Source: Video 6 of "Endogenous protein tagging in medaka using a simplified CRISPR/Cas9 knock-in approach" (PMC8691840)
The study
The authors use CRISPR/Cas9 to insert fluorescent protein sequences into genes of the medaka fish (Oryzias latipes), so that the proteins are tagged at their own loci. They make a set of knock-in lines and give a first description of each in living embryos.

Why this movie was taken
It is part of the first description of the mNG-myosinhc line, made to label muscle cells. The green fluorescent protein mNeonGreen is fused to the N-terminus of a muscular myosin heavy chain, a motor protein that works with actin. A stage 34 embryo, anaesthetised with tricaine and mounted in low-melting agarose, is filmed during muscle formation. There is one panel; the mNeonGreen signal is shown in grey, brighter meaning more tagged myosin. According to the methods, imaging was on a laser-scanning confocal microscope. The body region and the orientation of the embryo are not stated. The printed clock is in hours:minutes and runs from 00:00 to 16:08; the frame interval is not stated. Scale bar 50 µm.

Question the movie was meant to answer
How do the amount and distribution of tagged myosin, and the shape and size of the labelled cells, behave over time, and does this depend on position in the embryo?

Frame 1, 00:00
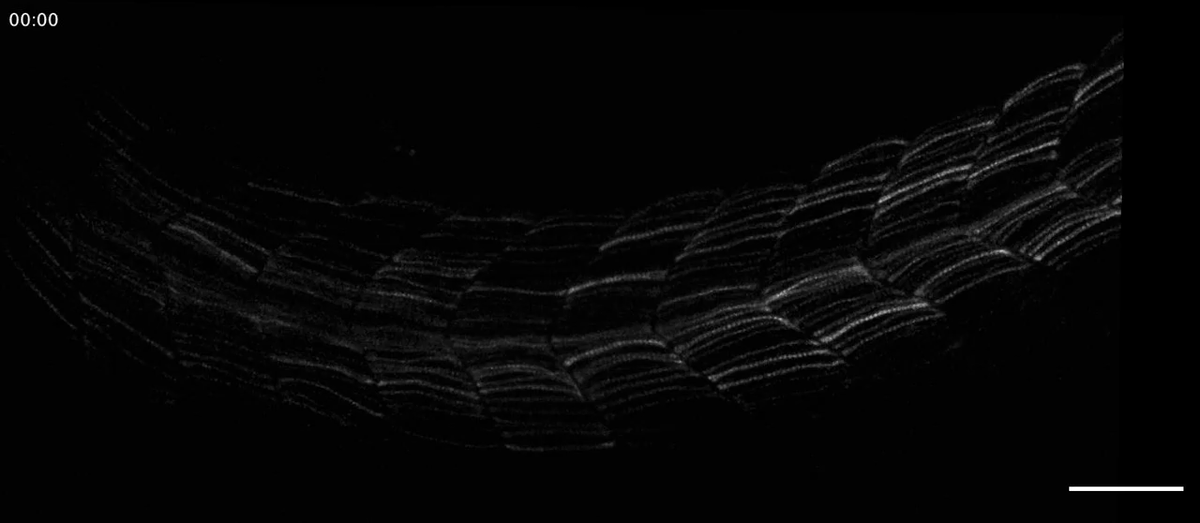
The trunk or tail muscle of this medaka embryo is arranged as a series of myotomes, segmental blocks in which fibres run lengthwise between connective-tissue myosepta. Within each fibre, myosin heavy chains assemble into thick filaments whose heads pull on actin, shortening the sarcomeres; the myosepta pass that force along the body for swimming. Tricaine suppresses these movements. Because mNeonGreen is fused to myosin at its own locus, the signal reports where that heavy chain accumulates, and the movie can test whether fibres add myosin, thicken or lengthen, and whether this varies along the body.

Muscle is already well differentiated: fibres span whole myotomes, roughly 45 µm, and end at dark, chevron-shaped boundaries. In the close-up, regular beads along the strands indicate myosin in sarcomeric A-bands. Labelling is uneven, with thin bright strands separated by dark gaps. These are probably single myofibrils or narrow fibres beside fibres with little of this myosin, unlabelled cell interior, or tissue outside the focal plane.

Myosin is brighter toward one end of the body and faint toward the other. Fish chevrons normally point headward, which would put the faint end anterior, but orientation is unstated. Differing maturity, isoform use or imaging depth could each explain the gradient.

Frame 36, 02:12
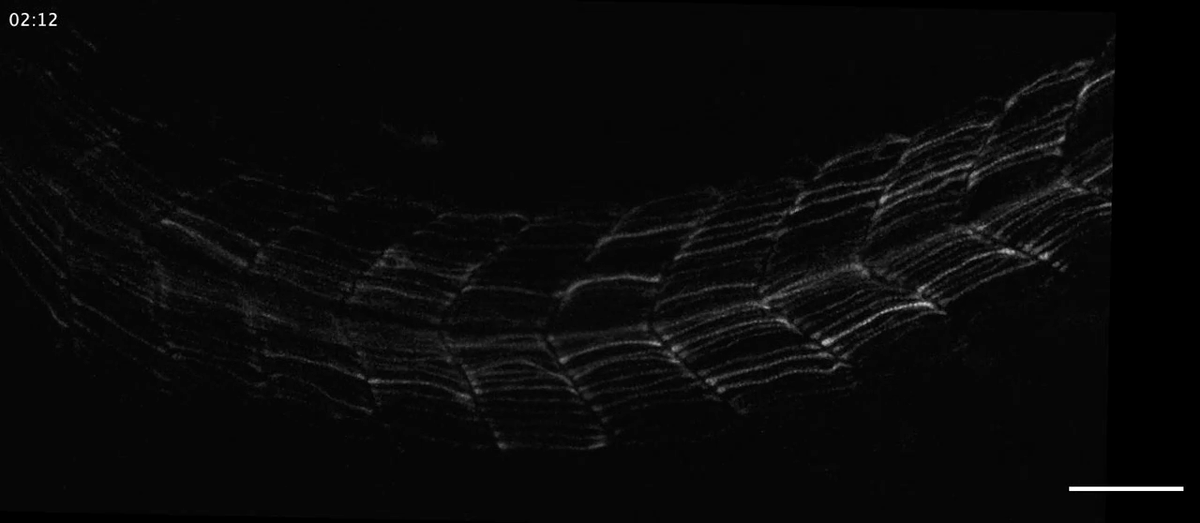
The fibres stay anchored to the same myosepta, but within two hours their contractile apparatus loses its neat order. The A-band beads, about 2.2 µm apart at the start, fade until they barely stand out. Smooth strands become wavier along the whole series, detectably within the first hour. In early zebrafish embryos, tricaine paralysis makes myofibrils wavy (PMC4814503), so loss of active tension is a probable cause here; slight tilt or defocus could also blur the beads. One bright mid-body fibre shows the change plainly: nearly straight at first, it comes to arch about 3 µm off the line between its ends.

Tagged myosin also shifts along the fibres. Their ends beside the myosepta brighten while their middles dim slightly, so the ends go from roughly 1.4 to 1.9 times as bright as the middles, with little change in total signal. In other muscles, new sarcomeres are added near such ends, so local addition is possible. Redistribution of loosely held myosin, or fibre ends bunching or tilting as the body bends, would look similar.

Myosepta move apart by only 1–2%, too little to tell growth from straightening. The brightness gradient along the body persists. Additional strands at the faint end coincide with tissue shifting into view, so they are not evidence of new myosin expression.

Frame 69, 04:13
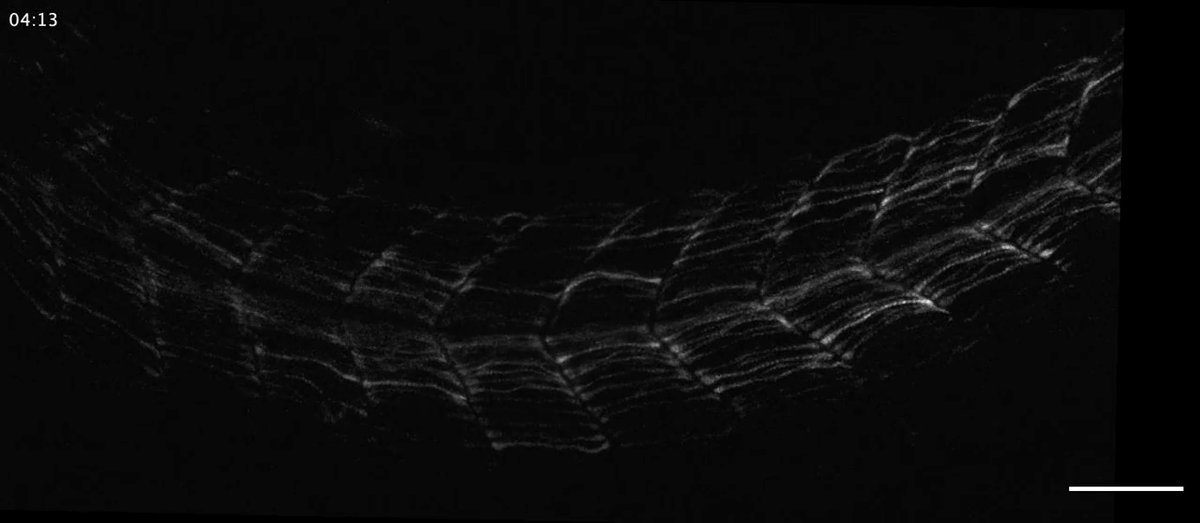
The fibres keep their attachments, yet go on buckling between them. The bright mid-body fibre now arches about 6 µm off the line joining its ends, twice as far as at 02:12, while its myosepta stay about as far apart. Waviness rises in faint, mid-body and bright myotomes alike, so it is a response of the whole series and not of the brightest part. The regular A-band beads no longer stand out. At about 03:15, one strand in the brightest myotomes also steps into a sharp kink beside its myoseptum. Slack fibres without active tension, or fibres lengthening faster than the myosepta separate, would both produce this.

There is no wave of new myosin: total strand signal stays flat. Its distribution keeps shifting, with fibre ends now roughly 2.2 times as bright as fibre middles across the lower-tension, wavy series. At the outer edge of one limb of the chevron, short bright fibre ends persist and sharpen. Individual patches flicker, for example one beside a myoseptum near 03:15, so tilting and focus contribute, but the general enrichment lasts. Local myosin addition therefore remains possible, although dimmer middles suggest that existing myosin is being redistributed or re-oriented.

The series of myotomes lengthens by about 1%, through slow growth or slight straightening. The faint end stays faint, so the positional difference is lasting.

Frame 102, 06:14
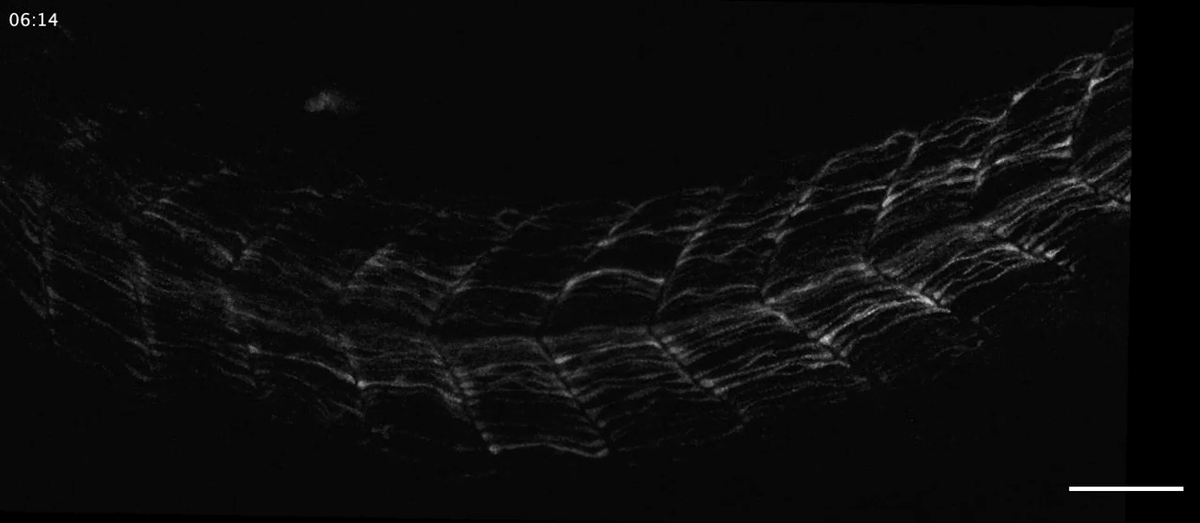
The muscle begins to gain tagged myosin signal. After four flat hours, strand signal rises by roughly 10% in faint, mid-body and bright myotomes alike, starting between about 04:30 and 05:30. Probably myosin is being added to existing myofibrils across the whole series. A change in detection could contribute, but the background does not rise with it.

Waviness has levelled off overall, while the arrangement of strands still changes. In the limb carrying the short bright fibre ends, closely bundled strands become more separate and wavier, most clearly after about 05:30, while staying attached to the same myosepta. Slackening or re-orienting fibres would explain this; fibre thickening or splitting is not resolved. The short fibre ends persist without steady growth, whereas the outermost fibre of a mid-body myotome brightens progressively at one end, a better candidate for local accumulation.

The bowed mid-body fibre keeps its arch but is slightly longer along its contour, nearly 48 µm against about 46 µm. The series also lengthens by 1–2%, in mid-body as well as at its ends, consistent with slow growth or straightening. A few faint, broken strands appear at the outer margins, where drift into focus is as likely as new myosin. The positional gradient persists.

A diffuse patch brightens outside the myotomes from about 05:30. It lacks fibre structure, so it is probably autofluorescent pigment or other non-muscle tissue.

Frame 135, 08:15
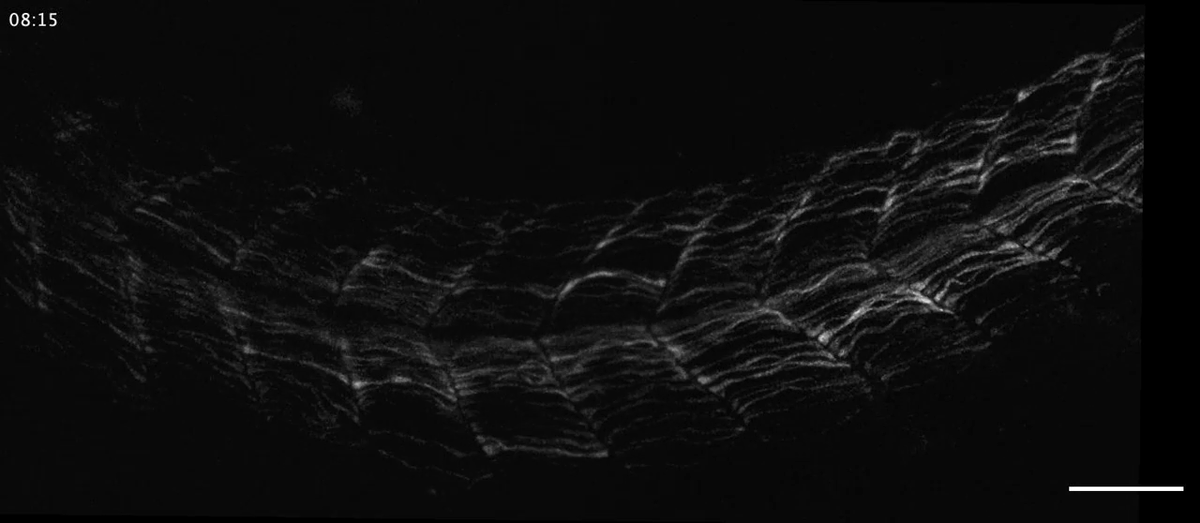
Tagged myosin continues to accumulate across the series, by roughly another 10–15%, including at the faint end, which still remains the dimmest. Strand contrast rises in step with total signal, which argues against better focus as the sole cause.

The strands in the brighter myotomes also rearrange. Near the chevron apex, a hazy, closely packed band resolves into separate, roughly parallel strands from about 07:10. In the adjoining limb, strands brighten and bow more strongly from about 07:30. Some converge at the myosepta around dark, spindle-shaped gaps. These could be peripheral myofibrils of one fibre, parted as it thickens, or neighbouring fibres moving apart; without a membrane label the movie cannot decide.

Fibre middles brighten faster than most fibre ends, so the early concentration at the myosepta largely evens out, and the short bright ends at the outer edge dim and lose their sharpness by 08:15. The outermost mid-body fibre is an exception: one of its ends keeps brightening. Beyond it, in the next myotome toward the faint end, thin strands become visible from about 07:00. These may be fibres newly accumulating myosin at the growing margin, or fibres coming into focus.

The same myosepta anchor the fibres, and the bowed fibre lengthens slightly, to about 49 µm along its contour. The diffuse patch outside the muscle fades, so it was transient and says little about myosin.

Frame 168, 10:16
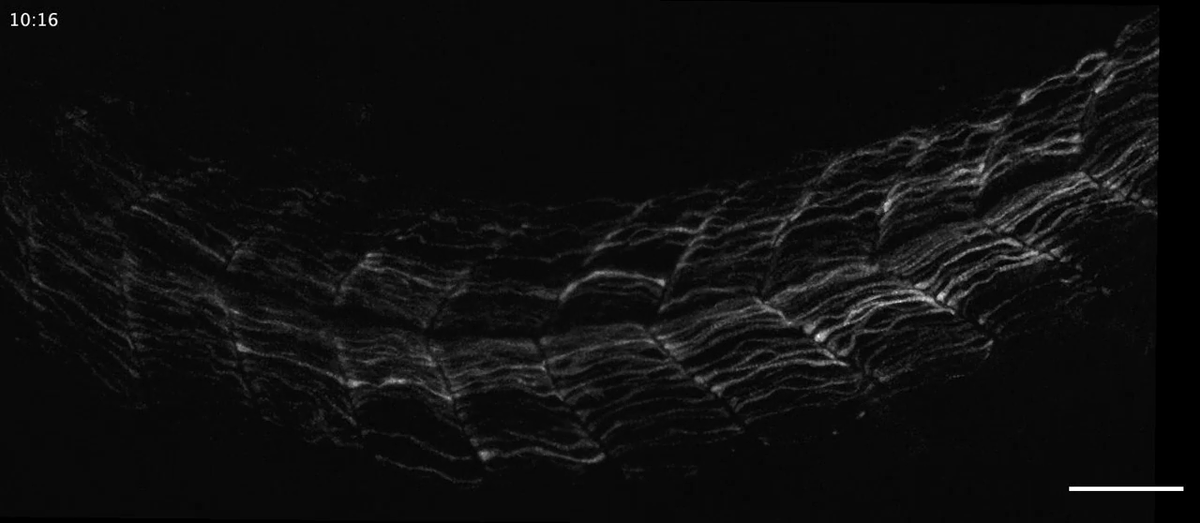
The muscle keeps adding tagged myosin signal while the fibres hold their attachments. Strand signal rises by a further 12–14% in all parts of the series, the faint end included, so the gain is general and not confined to the brightest myotomes; in absolute terms those still gain most. Near the chevron apex, the hazy band sharpens further from about 09:10, and in the adjoining limb more strands become traceable between myosepta, out to the margin, by 10:16. Because signal rises along the whole series without strands becoming sharper on average, myosin addition to existing myofibrils is more likely than focus alone, although superficial fibres may also be coming into view.

At the outer mid-body margin, the thin strands beyond the former outermost fibre become continuous between myosepta, and that fibre's bright end brightens further. They may be young fibres filling with myosin; their birth is not seen.

A sharply kinked strand end beside one myoseptum in the brightest myotomes gradually smooths into a continuous strand. Waviness is therefore partly reversible, which fits fibres being slackened and re-tensioned better than one-way remodelling.

The bowed fibre stays about 49 µm along its contour. The visible series lengthens by about 1%, mostly outside mid-body, through slow growth or straightening. The brightness gradient remains, but the difference is in level more than in relative change.

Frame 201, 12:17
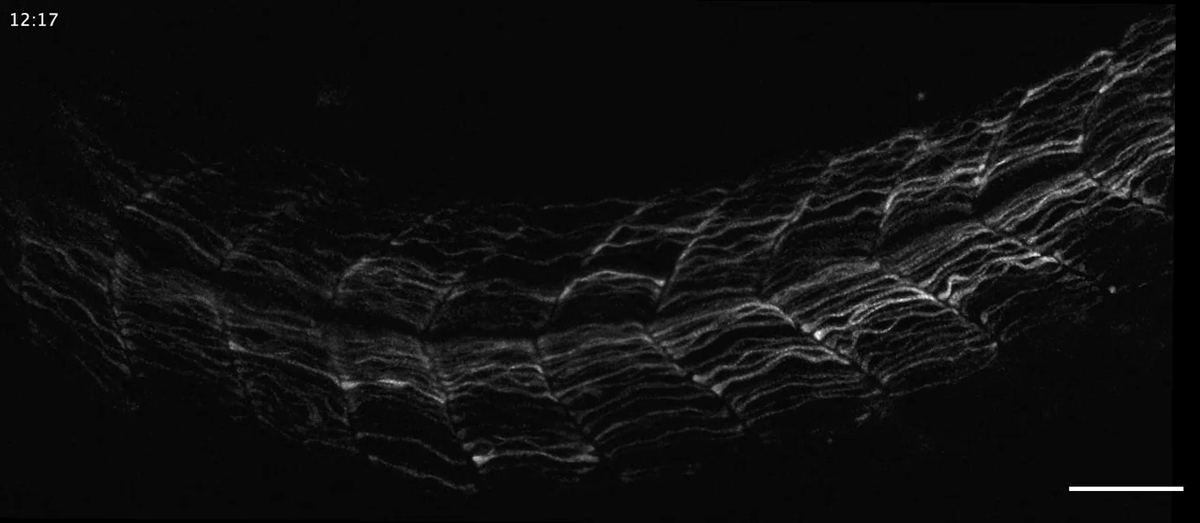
The muscle keeps its fibres anchored, gains another 12–18% in strand signal along the whole series, and goes on rearranging its strands. In one limb of the brighter myotomes, a strand that ran fairly smoothly to its myoseptum at 10:16 develops a bend beside it, which sharpens into a bright kink between about 11:33 and 12:17, and neighbouring strands become wavier. Kinks can thus form as well as smooth out, which again suits fibres that slacken locally, probably because tricaine removes active tension. In the opposite limb, the ends of two parallel strands draw together at a myoseptum, but the strands remain two lines at 12:17, so fibre thickening or fusion is not shown.

Faint strands become easier to trace in the dark outer part of the brightest myotomes. Several were already there as broken lines at 10:16, which fits gradual filling with myosin as well as entry into focus. At the outer mid-body margin, the bright end of one long fibre gains further, and additional thin strands lie beyond it.

The bowed mid-body fibre is nearly unchanged, at about 50 µm along its contour, and the visible series lengthens by about 1%. The faint end remains the dimmest, so the amount of myosin still depends on position, although the relative gain does not.

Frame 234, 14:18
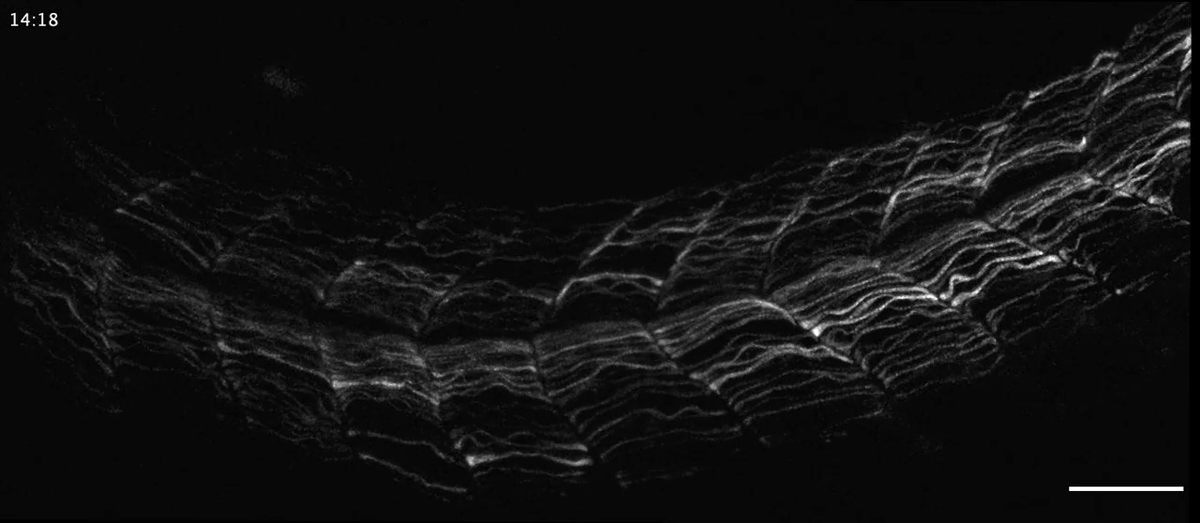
The fibres keep their myoseptal attachments while tagged myosin continues to rise along the whole series, by roughly 10%, most strongly in absolute terms in the brightest myotomes. From about 13:30, strands near the visible end of the series separate into brighter lines, and their ends brighten beside a myoseptum. The sharp kink seen at 12:17 persists, so local slackening can last for hours. Myosin addition to existing myofibrils is the likelier cause of the general rise, because strands do not sharpen on average as they brighten; locally, better focus may contribute.

In the opposite limb, the paired strands lie close together and share a bright, upturned end, yet remain separable, so they give no evidence of thickening. In mid-body, one fibre becomes more evenly bright along its length as a dim stretch fills in. Thin strands loop beneath the bowed fibre and rejoin it near its ends, so this bright band probably contains several myofibrils, or lies over neighbouring fibres. The bright end of the outermost mid-body fibre stops gaining but stays bright.

The bowed fibre stays about 50 µm along its contour, and the series extends by about 2%, mostly toward the faint end. That end remains the dimmest. Outside the muscle, a diffuse patch moves steadily past the myotomes, roughly 20 µm, probably a migrating or sliding non-muscle cell.

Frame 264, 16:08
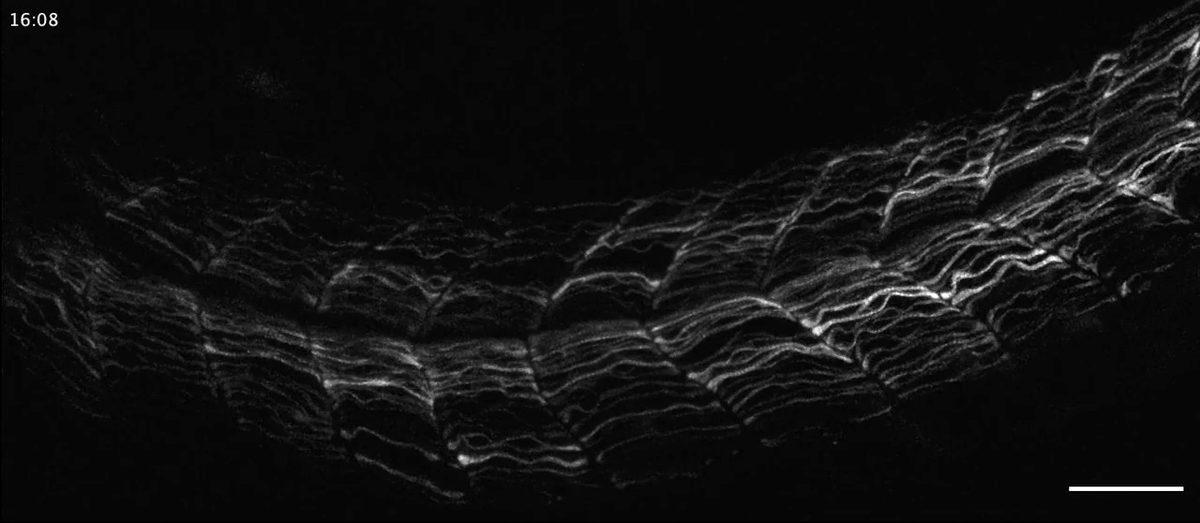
The muscle ends the movie with the same fibres and attachments, more tagged myosin, and strands that are still wavy. In the brightest myotomes, fibre ends gather and brighten along one myoseptum from about 14:51, forming a branched convergence by 16:08. Local myosin accumulation is possible, but tilting or overlap of neighbouring ends is at least as likely. An isolated end farther out becomes hooked after about 15:13.

The long-lived kink opens into a gentler bend by 16:08 while the same limb stays wavy, so even hours of local slackening are partly reversible. In the opposite limb, the paired strands are plainly two lines near the myoseptum, which speaks against fusion or thickening.

Mid-body strands toward the faint end become more distinct, in line with the rise in signal there. The series lengthens by 1–2%. The bowed fibre now measures about 50 µm along its contour, roughly a tenth more than at the start, but its ends are only about 5% farther apart; the excess appears as its arch.

Across 16 hours, the myosin gradient persists, while strand signal roughly doubles everywhere after an initial flat four hours. Thin strands now lie beyond the fibres that formed the outer margin at the start, so new labelled fibres are possible but not proven; true thickening remains undemonstrated.

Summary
Tagged myosin heavy chain sits in myofibrils of segmented body muscle. Fibres pull on the myosepta that bound each myotome, though tricaine suppresses movement here. At 00:00 the muscle is already differentiated: smooth strands with beads every 2.2 µm span the myotomes, brightest toward one end of the body. In the first four hours, total signal stays flat, but the beading fades, strands become wavy along the whole series, and fibre ends brighten relative to middles. From about 04:30, strand signal rises steadily in every part of the series, roughly doubling by 16:08, and the early concentration at fibre ends evens out. Strands separate in the brighter myotomes, individual kinks form and relax, and thin strands appear beyond the original outer margin, so the labelled band is about a quarter deeper from dorsal to ventral. Fibres keep their myoseptal attachments. The visible series becomes roughly 10% longer, at 1–2% every two hours.

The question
The movie answers it largely. Amount: tagged myosin signal is flat, then about doubles, at the faint end as much as at the bright end in relative terms. Distribution: it shifts toward fibre ends early, then spreads into more, evenly labelled strands. Shape: strands go from straight to wavy within about four hours, everywhere alike, then stay so. Size: the bowed mid-body fibre grows from 45 to about 50 µm along its contour, while its ends separate by only about 5%. Position sets the level of signal, which stays lowest at the faint end, but not the onset of waviness or the relative gain. Thickening of individual cells is not established, because without a membrane label a strand could be a fibre or a myofibril. New fibres at the margin are possible but not proven. Focus or detection could explain part of the gain, although strands do not sharpen as they brighten and the background does not rise with them. Unstated orientation prevents assigning the gradient to head or tail.

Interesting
Strands become wavy while still anchored. Tricaine paralysis makes myofibrils wavy in early zebrafish embryos, reversibly (PMC4814503), so lost tension is a likely cause; the bowed fibre also lengthens faster than its myosepta separate. I am confident of the waviness, less of its cause. Film with and without tricaine, or in paralysed mutants, with a membrane label.

Some fibres, including the bowed one, stay much brighter than neighbours for 16 hours. They may belong to a different fibre type or express more of this myosin. The stability is clear for the bowed fibre; its meaning is a guess. Co-label slow and fast myosins, or use in situ hybridisation for this gene, with full-depth stacks.

Myosin signal gathers at fibre ends beside myosepta, mostly transiently in the first four hours, but persistently at one end of the outermost mid-body fibre, which brightens several-fold by about 13:00 and stays bright. Local myosin addition is plausible there; elsewhere redistribution, overlap or tilt is at least as likely. Photobleach fibre ends and centres to compare recovery, and count sarcomeres with a Z-disc marker.

